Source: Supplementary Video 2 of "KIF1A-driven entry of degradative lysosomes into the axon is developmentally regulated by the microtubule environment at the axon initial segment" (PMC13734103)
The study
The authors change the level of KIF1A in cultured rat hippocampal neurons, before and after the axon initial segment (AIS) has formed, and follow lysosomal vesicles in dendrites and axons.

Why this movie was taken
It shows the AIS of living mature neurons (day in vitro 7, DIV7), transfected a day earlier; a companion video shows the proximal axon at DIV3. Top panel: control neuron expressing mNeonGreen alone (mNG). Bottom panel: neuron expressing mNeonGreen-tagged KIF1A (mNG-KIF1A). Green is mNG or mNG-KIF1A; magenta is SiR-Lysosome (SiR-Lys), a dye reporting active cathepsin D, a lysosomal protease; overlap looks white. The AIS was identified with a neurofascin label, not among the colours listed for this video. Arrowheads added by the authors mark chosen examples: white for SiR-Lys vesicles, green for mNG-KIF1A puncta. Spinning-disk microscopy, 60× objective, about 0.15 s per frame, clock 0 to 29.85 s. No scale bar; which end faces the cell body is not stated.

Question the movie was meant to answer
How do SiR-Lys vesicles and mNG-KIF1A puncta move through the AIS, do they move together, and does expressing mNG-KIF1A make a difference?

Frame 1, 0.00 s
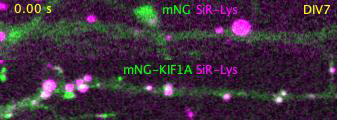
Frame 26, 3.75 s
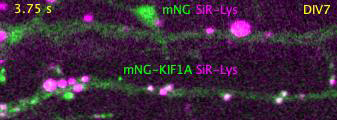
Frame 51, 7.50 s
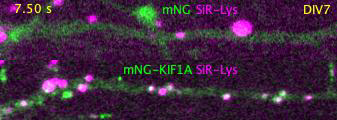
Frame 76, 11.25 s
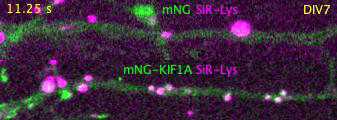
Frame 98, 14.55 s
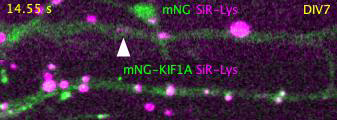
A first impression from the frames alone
KIF1A-only puncta run outward while SiR-Lys vesicles on the same shaft run mostly inward. Seen: KIF1A puncta without obvious SiR-Lys repeatedly run away from the cluster (0 to 3.3 s, 15.9 to 22.4 s, 23.85 to 29.85 s), past double-labelled vesicles that park or move toward the cluster. At least one unmarked punctum does the same. Inference: the motor sorts onto two carrier classes, an outward one with little active cathepsin D and a mostly inward lysosomal one on which KIF1A is a passenger. Arrowheads select outward examples and the puncta are faint, so the bias needs unselected tracking.

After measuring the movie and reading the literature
Motor leaves without lysosome dye, returns with it
In three mature nerve-cell axons, most spots of the motor KIF1A running away from the cell body had little or no lysosome-activity dye, while most dye-bright lysosomes running back carried the motor as well.

The cause of the split, the nature of the outward carriers and the inward driver are untested here, and the main figures could not be viewed. What can be tested is direction and dye content.

In the mature mNG-KIF1A axon, automatic tracking with arrowheads masked found 15 moving green segments. All 7 outward ones had little magenta; all 8 inward ones were double-labelled. They come from about 6 puncta and 4-5 vesicles, so the sample is small. Two other mature wild-type axons show a weaker form: 15 of 18 and 13 of 17 outward segments motor-only, 7 of 11 and 4 of 5 inward double. No such split was detected in the young axon or after ankyrin-G or EB depletion, where inward tracks were few.

The first reader also said SiR-Lys vesicles run mostly inward. That holds in the main axon (5 inward, 0 outward detected) and Scr (11, 3), but not clearly in WT (5, 4), and not in axons with mNG alone (6, 5 and 7, 8). In Scr and WT all 7 outward SiR-Lys tracks also carried the motor. So two strictly separate carrier classes are not supported; a bias is.

Is the motor on inward lysosomes real? Eighteen of 21 inward dye segments in the three wild-type control axons exceed a green/magenta ratio of 0.25, against 2 of 26 dye tracks in mNG-only axons. Leakage is not nil: in one mNG-only axon 8 of 9 detected green tracks followed the dye, and display scaling differs between panels. Leakage the other way (0.08-0.23) covers most of the magenta on outward puncta, but 2 of 7 exceed it, so some may carry dim dye.

The source paper already makes the outward half its main result and says so in this video's caption. It cites earlier work for inward vesicles being more degradative. Its Fig S5b, viewed, shows thick inward LAMP1/SiR-Lys tracks left unmarked, and its plots are anterograde only. Fig S4 shows KIF1A raising synaptophysin at axon tips, so some outward puncta may be synaptic precursors. KIF1A on inward SiR-Lys vesicles was not found in the text read.

The nearest opened precedent has KIF1A moving inward with BACE1. What remains new is the same behaviour on cathepsin D-active vesicles at the initial segment, in three axons: a new case of a known kind. One T258M axon, with 5 of 7 inward segments lacking green, is a lead only. Scoring retrograde tracks in the authors' existing axons would settle both.

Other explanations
Not mutually exclusive.
1. Outward puncta are synaptic vesicle precursors, dense-core or ATG9 carriers, not lysosomal. About 60% for a good part. For: Fig S4c,d, viewed, shows more synaptophysin at axon tips with GFP-KIF1A and overlap there. Against: LAMP1 tracks without SiR-Lys also run outward (Fig S5b). Untested: needs KIF1A with LAMP1 or synaptophysin.
2. Outward puncta carry SiR-Lys below detection. About 30% for some. For: 2 of 7 main segments exceed leakage; a track marked by the authors as SiR-Lys scores only 0.5 noise units; Fig S5e shows dimmer anterograde SiR-Lys at DIV7. Against: 5 of 7 are at or close to leakage level.
3. Inward green is bleed-through, autofluorescence or compression. About 7%. For: 8 of 9 green tracks in the Video 5 mNG-only axon follow SiR-Lys, and single ratios reach 0.54. Against: only 2 of 26 mNG-only tracks exceed 0.25, versus 18 of 21. Display scaling differs between panels, so ratios compare only roughly.
4. Arrowhead selection or arrowhead pixels. About 2%; masked and unselected.
5. Inward green-only puncta missed as faint. About 20%; five were found in Scr and WT.

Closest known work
Nearest opened: PMC5132087 (keyword passages). Same: KIF1A-GFP moves with a cargo (BACE1) both outward and inward in axons, and KIF1A is suggested to be dynein cargo; other cargoes show little KIF1A co-migration. Differs: sympathetic neurons, BACE1. Left as new: KIF1A on inward vesicles with active cathepsin D at the hippocampal AIS, in three axons.
PMC13734103 (source, opened): same outward KIF1A-only puncta; retrograde side not analysed in what was read.
PMC7478246 (keyword passages): lysosomes and synaptic vesicle precursors are separate carriers, both moving both ways; no KIF1A imaging in passages read.
Abstracts only, not opened: PMC9718525, PMC12776041, PMC13419745, PMC9452499 (ARL8 links lysosomes to both kinesin and dynein, which could explain a kinesin on inward lysosomes).

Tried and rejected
Fourier directional energy: brightness-weighted, gave main green 0.41 rightward, i.e. against a net outward KIF1A signal, because bright inward vesicles carry KIF1A; a synthetic rightward test scored only 0.73, so it was not used for counts. Per-frame points: main green 0.35 rightward, and 63% of outward points counted as 'double' with a loose cut; this went against the reading but had no chance level, and crossings with bright vesicles inflate it. A noise-unit cut called 2 of 7 outward segments double; the ratio cut of 0.45, chosen after seeing the gap, called 0. Looser thresholds were no better than shuffled. One script returned nothing. No scale bar in this video, so speeds stay in pixels.

